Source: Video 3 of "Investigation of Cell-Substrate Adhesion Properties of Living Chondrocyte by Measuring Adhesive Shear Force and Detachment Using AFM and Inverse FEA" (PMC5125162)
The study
The authors use an atomic force microscope (AFM) to push sideways on single living human primary chondrocytes (passage 1-2, from knee surgery patients) in plastic Petri dishes, measure the lateral force, and compare it with computer models. Cells are tested 3, 6 or 24 h after seeding.

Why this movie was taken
Videos 1 to 3 show details of the AFM lateral force experiment. This one is probably the 24 h cells, but that is inferred from the order; the file does not say. It appears to be a single transmitted-light view with no fluorescent marker described. The dark, pointed bar is presumably the AFM cantilever, which has a pyramidal tip. In the experiment it is moved quickly to the middle of a cell during contact scanning and pushes with one scan line at 50 µm/s. No clock or scale bar is visible in the two frames seen; frame interval and scale are not given.

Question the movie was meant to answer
How does an attached chondrocyte respond, in shape and in contact with the dish, when the AFM tip pushes it sideways?

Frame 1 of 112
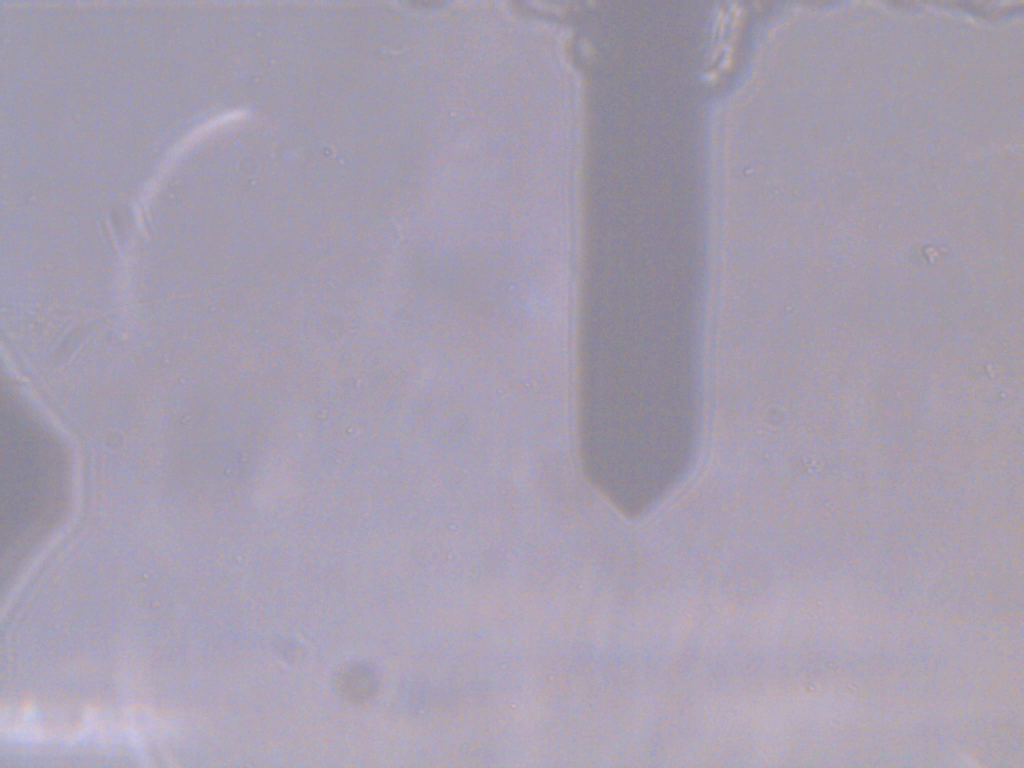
A cultured chondrocyte holds onto its dish through integrins, which bind matrix proteins adsorbed on the plastic and connect through talin and vinculin to the actin cytoskeleton. In culture generally, a freshly seeded chondrocyte is rounded and weakly held. Over hours it flattens as actin polymerisation extends its margin, adhesions mature and actomyosin tension builds, so a sideways push meets both cell stiffness and a larger bonded area. The AFM tip is about to test which yields first: whether the cell body deforms while its contacts hold, or the contacts peel from the plastic.

For now no cell is visibly under load. The pointed cantilever is in view with no deformed or displaced cell body at its end. Lumpy, refractile material clings to the lever's base; it could be residue of cells from earlier tests, but nothing identifies it. The bright curved edge, the striations at its foot and the second dark point at the side are not cell material: the study's Videos 1 and 2 show the same shapes in the same places over different dish areas, so they belong to the instrument or its light path.

In those recordings, untouched spread chondrocytes appear only as a faint marginal line around fine granules. A flat, unstained lamella bends light this little, so the target here could go unseen or lie under the lever. Adhesion strength cannot yet be judged; this is the baseline before any visible push.

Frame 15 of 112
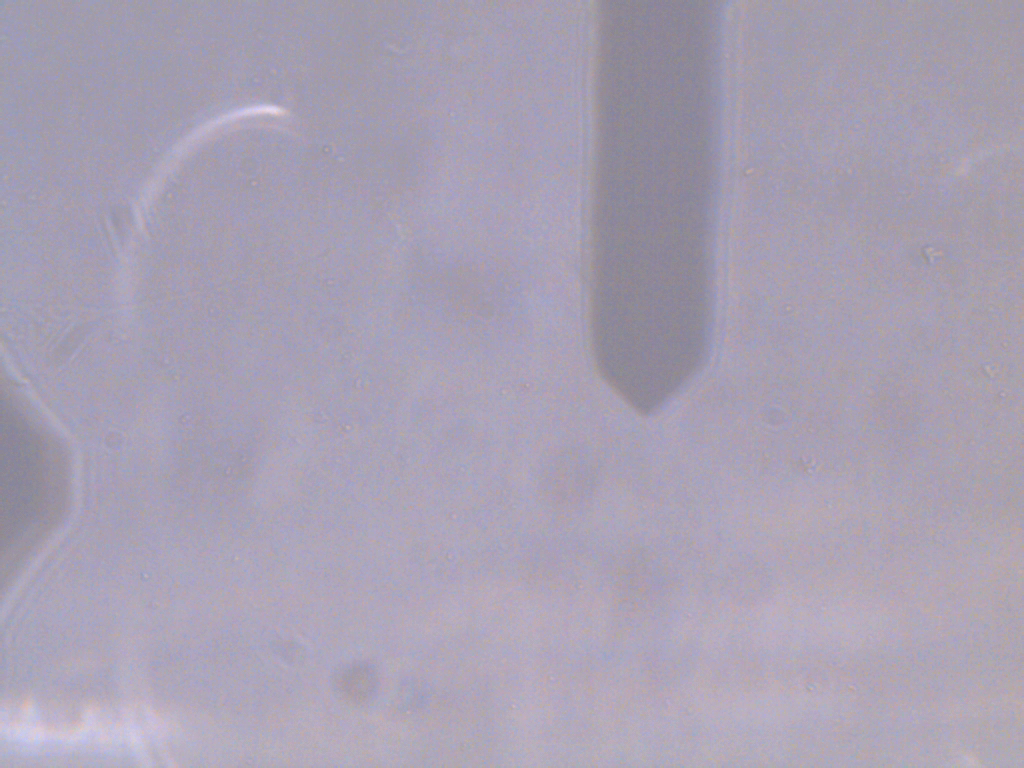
No chondrocyte is being loaded or peeled yet. The cantilever is being drawn across the dish toward its base, backing away by a little less than one lever width from its starting site, while the small particles settled around it stay in place. The strip it vacates holds no recognisable cell body, so no target lay under the end of the lever at the start, although a very thin lamella or one out of focus could still be missed. A spread cell may still lie under the rest of the lever, ahead of the tip.

The bright curved edge lengthens at its free end as the probe moves, and a fainter arc appears on the far side. Neither is a chondrocyte spreading by actin polymerisation: both are fixed features of the instrument's light path that show more fully as the lever moves off. Adhesion remains untested.

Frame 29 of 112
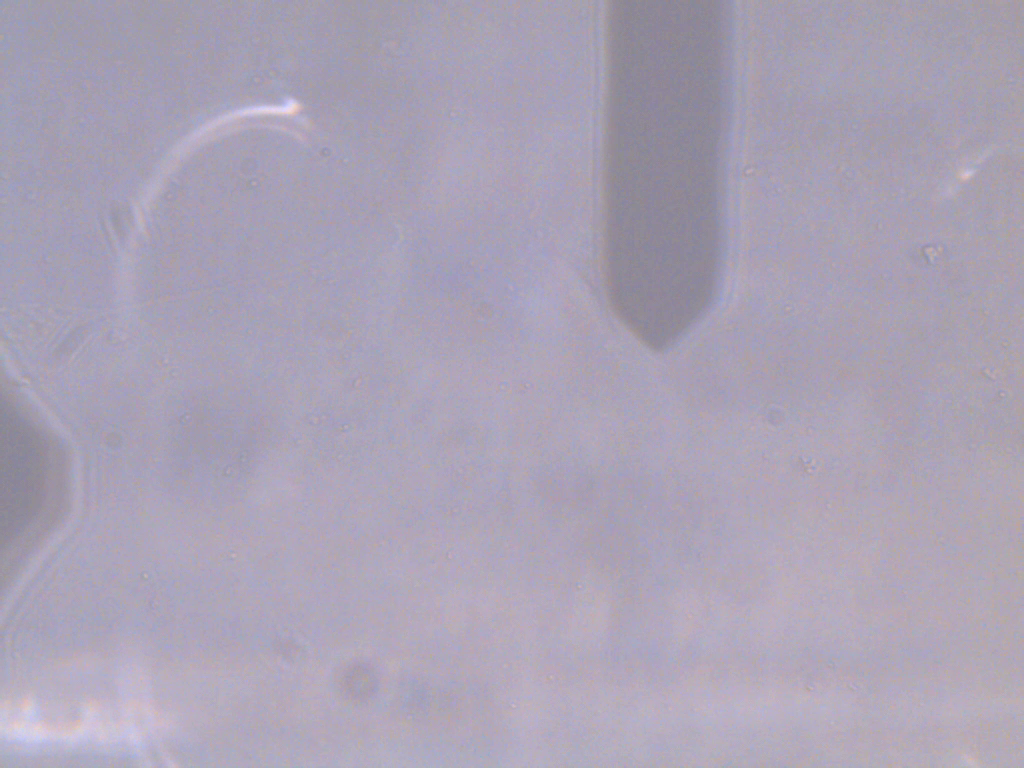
No chondrocyte is visibly being pushed yet, so its adhesions have still not been tested. The cantilever keeps withdrawing in the same direction, now somewhat more slowly, and the particles on the dish stay where they were. No cell body rounds up, shifts or trails behind the tip, as a bound cell under load would be expected to.

One candidate for cell material is a faint oblique line that becomes clearer beside the shoulder of the lever. It is probably the margin of a thin, well-spread chondrocyte, whose flat actin-rich edge gives little contrast without stain; untouched spread cells in the study's Video 1 show just such a line. It stays fixed to the dish while the lever slides past, so it is being uncovered and is not a fringe that travels with the lever. It does not bend, so the tip is not yet pulling on it. A scratch in the plastic is still possible. The distant arc and its counterpart brighten further, but they are optical features of the setup.

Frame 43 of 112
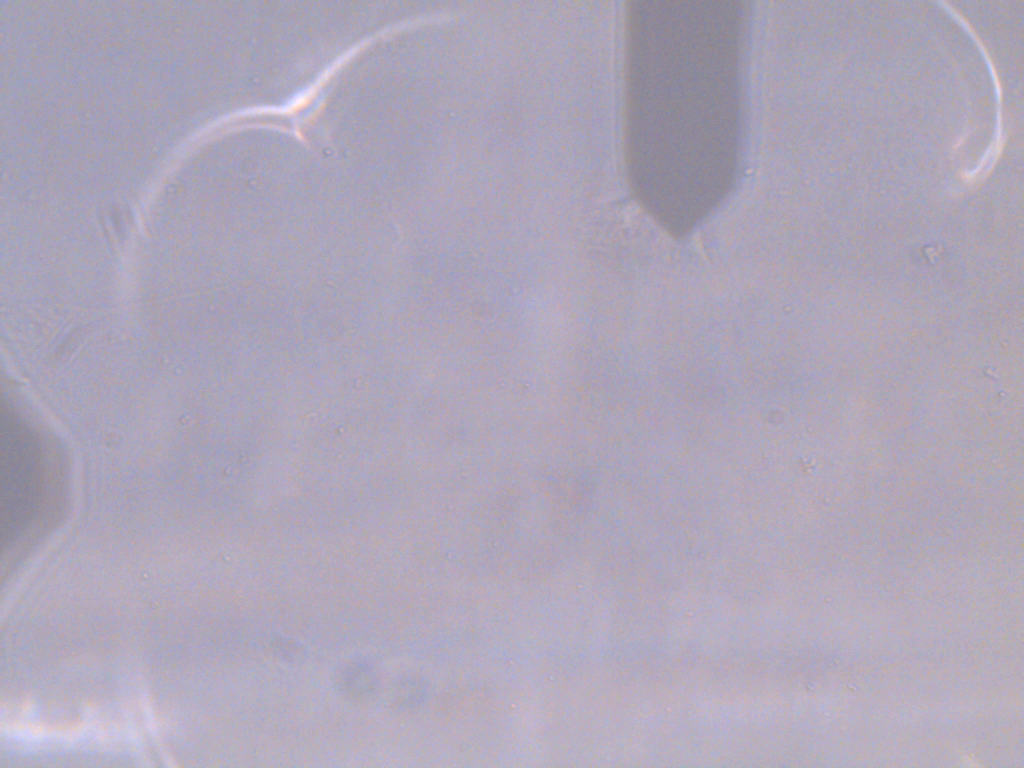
A thinly spread chondrocyte has probably just come under load. At first the lever uncovers it: the oblique line stays fixed, and from about frame 35 a patch of fine granules appears beside the shoulder and also holds its place while the lever slides on. A marginal line with granular cytoplasm inside it is how untouched spread chondrocytes look in the study's Video 1, so the line is now better read as a cell edge than as a scratch. The contacts under this part of the cell are still holding.

The response begins around frames 39 to 40, as the lever makes one of its longest single-frame advances. The granular sheet starts to move with it, folds sharpen at the shoulder and short strands are drawn out at the tip. Over frames 40 to 43 the sheet travels only about half as far as the lever. It is therefore being stretched, or its contacts are slipping, between the moving tip and parts of the cell still bound to the plastic; without labelled adhesions the two cannot be separated. The cell has not detached.

The arcs on both flanks brighten abruptly at the same moment, but this follows the lever's position and also occurs in the study's other recordings, so it is not a peeling cell edge.

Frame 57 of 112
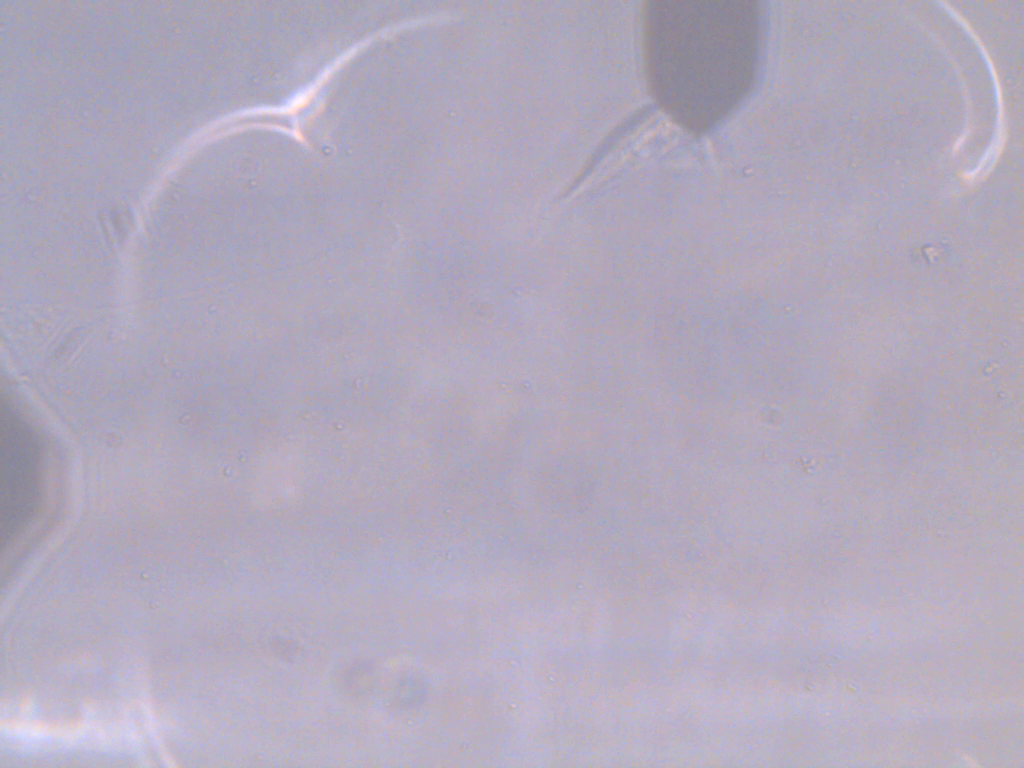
The chondrocyte, as the dragged sheet most probably is, now holds the dish through a few peripheral anchors while the lever pulls its body away. The lever advances by most of its own width, and the sheet beside its shoulder lengthens and swings toward the line of pull. Its two folded edges close together into a taut spindle whose far end stays almost fixed from about frame 48. This suggests that the cytoskeleton is carrying tension between tip and anchor, and that contacts along the sheet's lower edge yielded first, letting that edge slide inward. Granular material bunches up against the tip; the rest of the body is probably hidden beneath the lever.

A second process at the tip also lengthens between the moving lever and a fixed end, then loses more than half its length over frames 52 to 55. Its anchor has probably let go, through failed integrin-matrix bonds or a torn membrane tether; elastic recoil fits this speed better than active retraction. Fainter strands behind the tip are lost at about the same time. The load would then pass to the surviving spindle, which still holds. Detachment is therefore stepwise and incomplete.

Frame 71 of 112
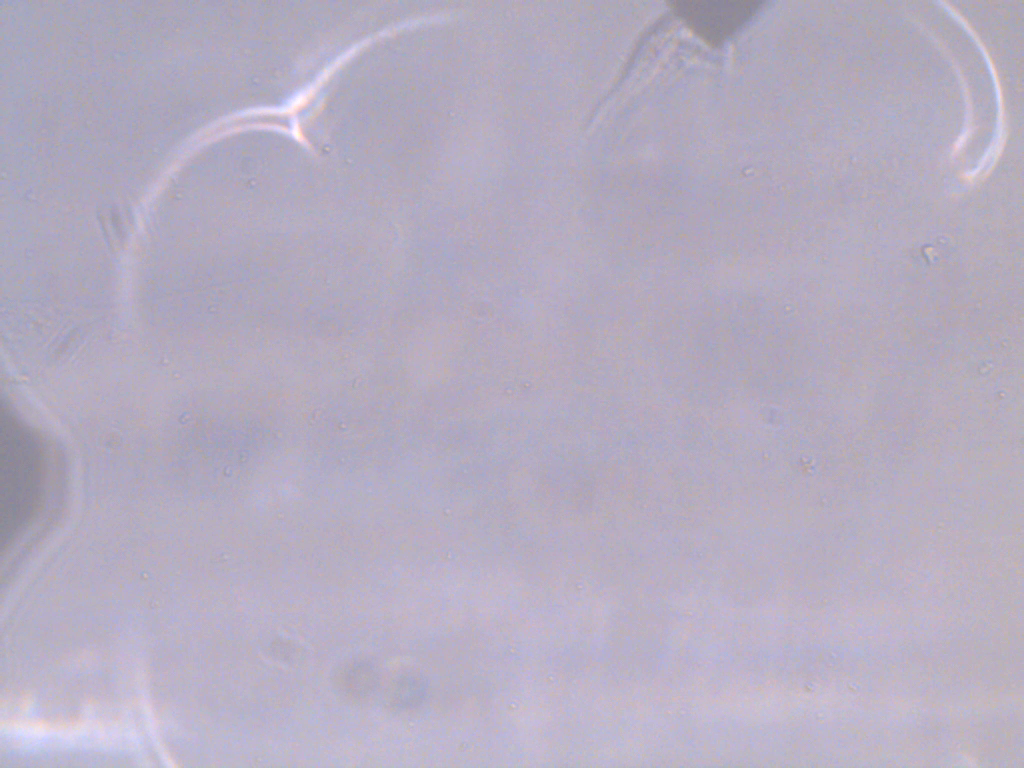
The chondrocyte's last visible hold on the dish has now probably failed. At first the spindle lengthens as the lever advances and its far end stays almost fixed, so the process that outlasted the earlier release is carrying the load. Around the middle of the interval that end lets go and catches up with the lever. It then follows at a nearly constant length, while the particles on the dish stay in place.

The tail shortens only partly on release and keeps its tapered, now split form. This suggests that stored elastic tension relaxes quickly but the cytoskeleton keeps much of the imposed shape; rounding up would need slower actomyosin remodelling. The crumpled body stays stuck to the tip. Whether integrin bonds broke or membrane tore from anchors left behind cannot be seen.

Peripheral contacts therefore failed one after another as the cell body stretched, rather than all at once. Unseen thin tethers, or contacts beneath the lever, could still drag on the dish.

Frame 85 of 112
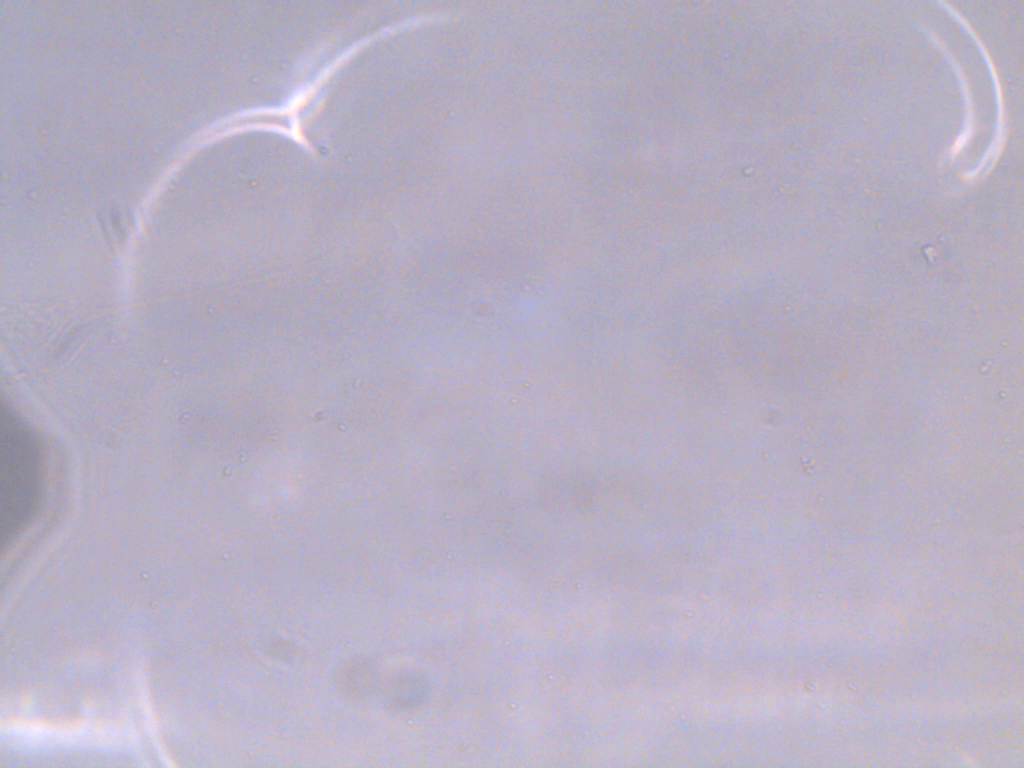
The chondrocyte now goes wherever the lever goes, with no sign that the dish still holds it. Until the lever leaves the field at about frame 76, the trailing process follows at its pace, neither stretching nor lagging as it would if a strong tether still held. The tail is the last part to go, by about frame 83. Its end looks blunter and more clearly forked as it leaves, which could be continued slow recoil, but with the lever and body out of view its length can no longer be compared. It does not visibly round up. In other cells, rounding after loss of adhesion is driven by actomyosin and takes minutes (PMC10165398), so it may be too slow to show here.

The vacated path shows no cell body, strand or obvious fragment, and the settled particles stay in place. This fits fairly clean peeling, but not necessarily breakage at the integrin-matrix bonds: other cells leave membrane threads behind as they detach, which would be too thin to see without stain. The arcs remain after the lever has gone because they are fixed features of the light path; they say nothing about the cell.

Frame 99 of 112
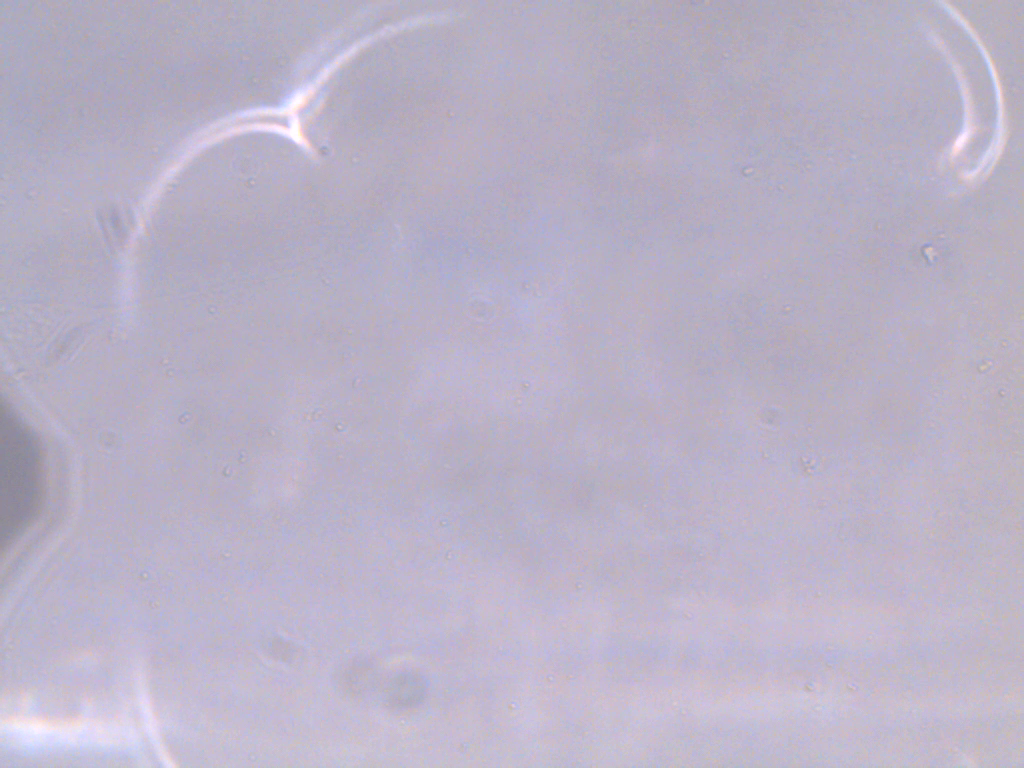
The dish stays empty of any recognisable chondrocyte, and nothing visibly changes over this interval. The detached cell remains out of view, so its recoil, rounding or survival can no longer be followed. No strand snaps back into the vacated path, and the settled particles hold their places. A strong, visible tether to this part of the dish is therefore unlikely, although unstained adhesion remnants could still be there.

The cleared path also lacks the fine granules and faint marginal line that mark spread chondrocytes left untouched in the study's Video 1. No large sheet of cell has been left behind, as far as this contrast can show. The arcs and striations that persist belong to the optical setup, so their stillness is no evidence about tension or relaxation in a cell.

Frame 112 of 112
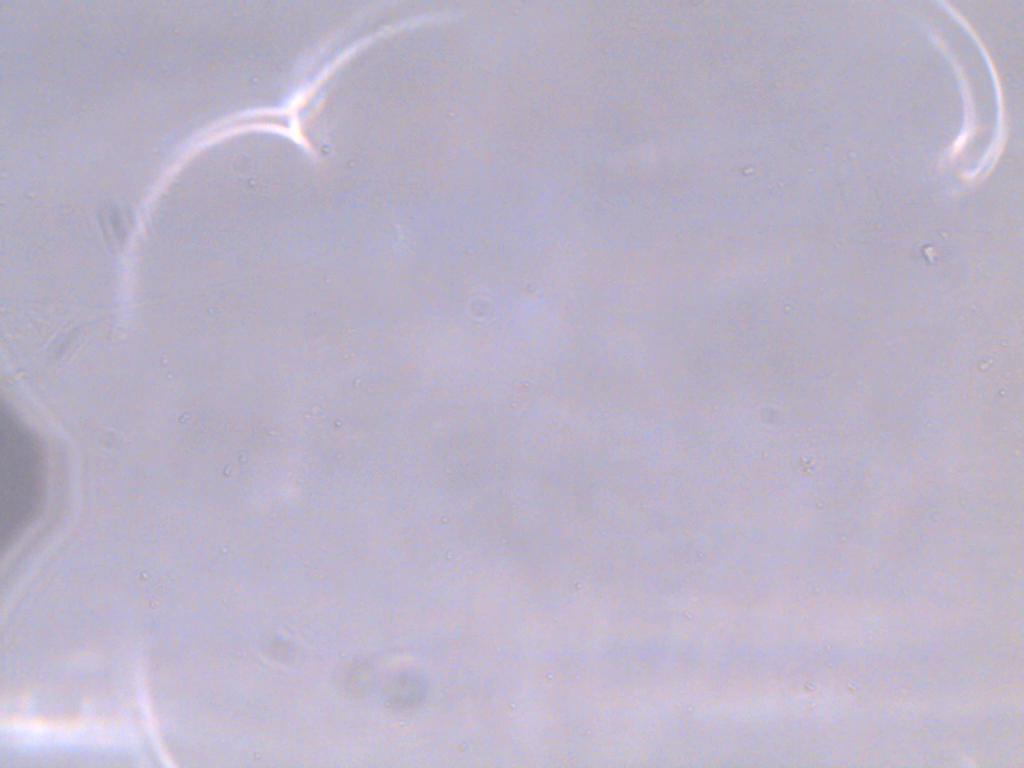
The dish shows no further response, and the movie ends with no recognisable chondrocyte on the cleared path. No strand recoils and no margin spreads back into it, and most settled particles stay where they were, with only flicker between frames. The stillness suggests that no visible mechanical relaxation is still under way here, but it cannot show whether integrins or membrane threads remain on the plastic.

The useful evidence remains the earlier sequence: a granular sheet first held in place, then stretched, one anchor releasing, then the last visible one, with only partial recoil. That fits peripheral adhesions failing in turn while the cytoskeleton deforms. No whole cell or nucleus was ever outlined, so calling the dragged sheet a chondrocyte rests on its granular texture and faint margin. Adhesion strength cannot be read without the force trace.

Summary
A cultured chondrocyte grips its dish through integrins, which bind adsorbed matrix outside and the actin cytoskeleton inside. Sideways load is therefore shared between stretching of the cell and failure of its contacts. The movie has no clock, so times are frame numbers.

From frames 1 to 29 no cell is loaded, although a faint oblique line, probably a spread cell's margin, is uncovered beside the lever's shoulder. From about frame 35 a granular sheet, probably thin cell material, is uncovered too and stays put until frame 39. Around frames 39 to 40 it starts to follow the lever, at about half the lever's pace. By frame 57 it has closed into a taut spindle with its far end nearly fixed, so it is carrying tension between tip and anchor. Over frames 52 to 55 a second process loses more than half its length, probably because its anchor failed. At about frames 62 to 63 the spindle's far end also releases. It recoils only partly, then follows the lever out of view; the lever leaves at about frame 76 and the tail by about 83. Through frame 112 the vacated path shows no recognisable cell and no further response.

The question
The movie answers partly. Frames 40 to 71 show that the loaded material, if it is a chondrocyte, first stretches into a tapered form while peripheral contacts hold. The visible contacts then fail one after another, not all at once. Partial recoil suggests stored elastic tension plus deformation that lasts at least briefly. Frames 85 to 112 show no visible attachment left behind.

Only the side of the cell behind the tip is seen, under tension; any part being pushed ahead of the tip is hidden under the lever. The same direction of stroke, with cell material trailing, appears in Videos 1 and 2. The cell's identity rests on its granular texture and faint margin, which match untouched spread cells in Video 1; no nucleus, whole outline or contact area is seen. Without force, scale or time, adhesion strength and the effect of seeding time cannot be judged.

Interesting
1. The spindle keeps a tapered, split tail after release (frames 63 to 75) and looks blunter as it leaves. Its cytoskeleton may have yielded or may relax only slowly: chondrocytes released from compression recover over roughly 40 s (PMC12340534), and the time scale here is unknown. I am moderately sure of the shape, less of the cause. Imaging labelled actin during timed pulls, with and without blebbistatin or latrunculin, would test this.

2. The cleared path looks clean (frames 85 to 112), but unstained remnants would be invisible. Peeling could break integrin-matrix bonds or tear membrane and leave integrins behind. I cannot tell which. Staining the site for integrin, vinculin and membrane, or imaging it by TIRF or interference reflection, would distinguish them.

3. When first loaded (frames 40 to 43) the sheet moves only about half as far as the lever. It could be stretching between tip and firm anchors, or its contacts could be slipping under it. I am fairly sure of the lag, not of the cause. Tracking labelled paxillin and substrate displacement during the pull would separate the two: adhesions that hold would stay put while the cell strains above them.

